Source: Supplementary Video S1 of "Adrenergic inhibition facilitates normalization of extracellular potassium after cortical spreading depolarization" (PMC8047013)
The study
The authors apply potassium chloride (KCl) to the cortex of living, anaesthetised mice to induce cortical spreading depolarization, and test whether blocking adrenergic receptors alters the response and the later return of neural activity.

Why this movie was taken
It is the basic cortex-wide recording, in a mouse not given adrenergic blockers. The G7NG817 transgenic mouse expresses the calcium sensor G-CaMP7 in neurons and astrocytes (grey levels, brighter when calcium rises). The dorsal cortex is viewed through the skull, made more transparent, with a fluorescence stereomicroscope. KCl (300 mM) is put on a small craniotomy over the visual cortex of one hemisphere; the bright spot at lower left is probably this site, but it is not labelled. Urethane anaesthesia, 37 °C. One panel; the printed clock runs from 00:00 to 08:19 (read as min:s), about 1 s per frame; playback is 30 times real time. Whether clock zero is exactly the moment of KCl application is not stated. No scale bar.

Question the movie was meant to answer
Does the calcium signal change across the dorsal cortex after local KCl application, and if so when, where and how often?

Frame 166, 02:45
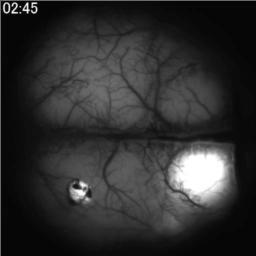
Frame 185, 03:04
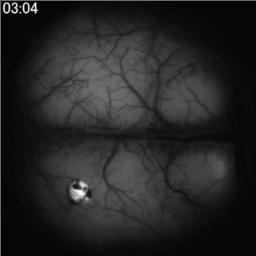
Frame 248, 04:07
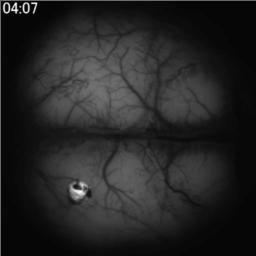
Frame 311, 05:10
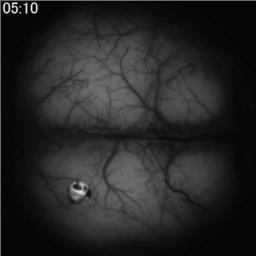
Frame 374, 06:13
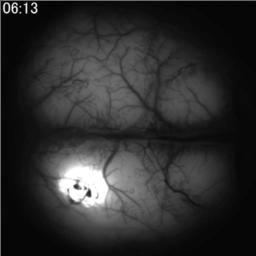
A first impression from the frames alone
A small response circles the craniotomy rim and dies without invading the hemisphere. Seen: about three minutes after the first ignition, G-CaMP7 rises faintly on the posteromedial rim (04:16), forms a clear cap on the medial rim (about 04:28-04:30), moves to the anterior rim, and survives as a small anterolateral patch (04:45) before it disappears (04:59). No applicator returns. The order runs one way around the opening and each sector recovers within about 10-20 s. Inference: this is an abortive spreading depolarization confined to a potassium-loaded ring bordered by cortex that is still refractory, possibly a short one-way circulation around an obstacle. The alternative is KCl fluid creeping along the rim and stimulating each sector in turn without any regenerative wave.

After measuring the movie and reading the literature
A small wave skirts the potassium hole, then dies
Between two large calcium waves set off by potassium in one mouse, a smaller and briefer calcium rise swept about half-way round the edge of the opening in about half a minute and died there, and its cause was not tested.

The cause was not tested: no DC potential, rim potassium, fluid marker or second mouse is available, and one measurement favours a fluid trigger. What is seen is one event, in one mouse, in the only movie that shows the rim.

Potassium on the visual cortex set off two large calcium waves. Between them a small response appeared beside the hole, frames 248-293, and a scan of the gap found no other. Five control rings stay below a tenth of its amplitude. Drift, repeated frames and saturation do not explain it.

I re-measured the order with 21 separate sectors. Half-rise times run from frame 248.6 to 276.6, forward in 19 of 20 steps, but the last three steps are not resolved. Travel is therefore shown for about 170 degrees. Timing changes along the rim, hardly at all outward (0.42 against 0.06 s/px), and 99% of 542 fitted pixels agree in direction. A weak arm went the other way and faded, so 'one way' needs softening. Speed is 1.2-1.7 px/s by method, about 3 mm/min (scale). In the same pixels it lasts 12 s, against 70 and 45 s for the full waves.

I favour an abortive spreading-depolarization-like wave, at about 62%. Signal that grows as it travels suggests regeneration, although rim geometry and baseline may contribute. The refractory border is inferred: dim fluorescence is not excitability. The circulation idea fails, since the arc never closes. Wave 2 reached this zone early and lasted as long there as elsewhere, so no lasting block is seen.

Against this, the reflection inside the hole fell from frame 236, about ten seconds before the event. Fluid may have triggered it, or moved round the rim and excited each sector in turn (about 30%). The reflection then stayed flat while the front travelled, and no fluid edge was seen, but neither excludes fluid flow.

The passages I read do not report the event. I looked at all four figures and the supplement. Fig 1A stops at 100 s and Fig 1B samples 2 mm away, with an unremarked bump that I could not tie to the event. Figs 2-4 do not show it. The nearest paper opened describes aborted CSD near KCl in slices under calcium-channel block; refractory bypass and spirals are modelled. What remains new is one drug-free example in vivo, along a craniotomy rim. Rim electrodes and dyed KCl in several mice would decide.

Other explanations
1) KCl fluid moving round the rim and exciting sectors in turn, no regenerative wave: about 30% (raised). FOR: reflection fell from frame 236, about 10 s before the event; short and rim-bound. AGAINST: reflection flat at 182 in frames 260-280 while the front travelled; no fluid edge seen in difference images; a second fall (182 to 163, frames 280-300) came with fading, not a new event. Simple outward diffusion from the hole does not predict mainly tangential timing; tangential fluid flow does, and is not excluded.
2) Astrocyte-dominated wave: about 5%; the sensor is in both cell types. From general knowledge the speed is fast for astrocyte waves. Not separable here.
3) Optical or display artefact: about 3%; controls flat, rise above 100% of baseline. Scatter plausibly explains the faint outer halo (profiles) and perhaps the last sectors.
4) True re-entrant circulation: under 5%, overlapping with the main reading; no closed circuit.

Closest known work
Nearest, PMC10408042 (opened at passages): in mouse slices, 'aborted CSD' died within 294 +/- 34 um of the KCl when CaV2.1 was blocked; just-subthreshold puffs gave responses near zero by 200 um. Same: local event dying near KCl. Differs: slice, drug, no travel round an opening, not between full waves. What is left as new: one in vivo, drug-free example running along a craniotomy rim between two full waves.
PMC3882242 (opened at passages): model in which refractory cortex makes waves bypass, slow or spiral. Same: proposed mechanism. Differs: simulation, no small rim event.
PMC7393358 (opened at passages): KCl waves in mice are directionally uneven, partly attributed to the induction site; cites spiral and peri-infarct circling waves. No aborted rim wave in the passages read.
PMC10903093 (opened at passages): azimuthal mapping of SD wavefronts; method only.
PMC5414898 (abstract opening only): SDs often cycle round local damage in human brain. Differs: injured tissue.

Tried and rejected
Drift, repeated frames, saturation and chance fluctuation: rejected. Second application: applicator seen only in frame 63 of the frames viewed. Simple outward diffusion: disfavoured by timing direction. Full re-entry: not supported. Bump at a distant ROI: inconclusive. Lasting block by the mini-event: not seen. Fluid as a trigger: NOT rejected; the hole's reflection changed first. Ten literature searches gave no direct match, in open-access titles and abstracts only.

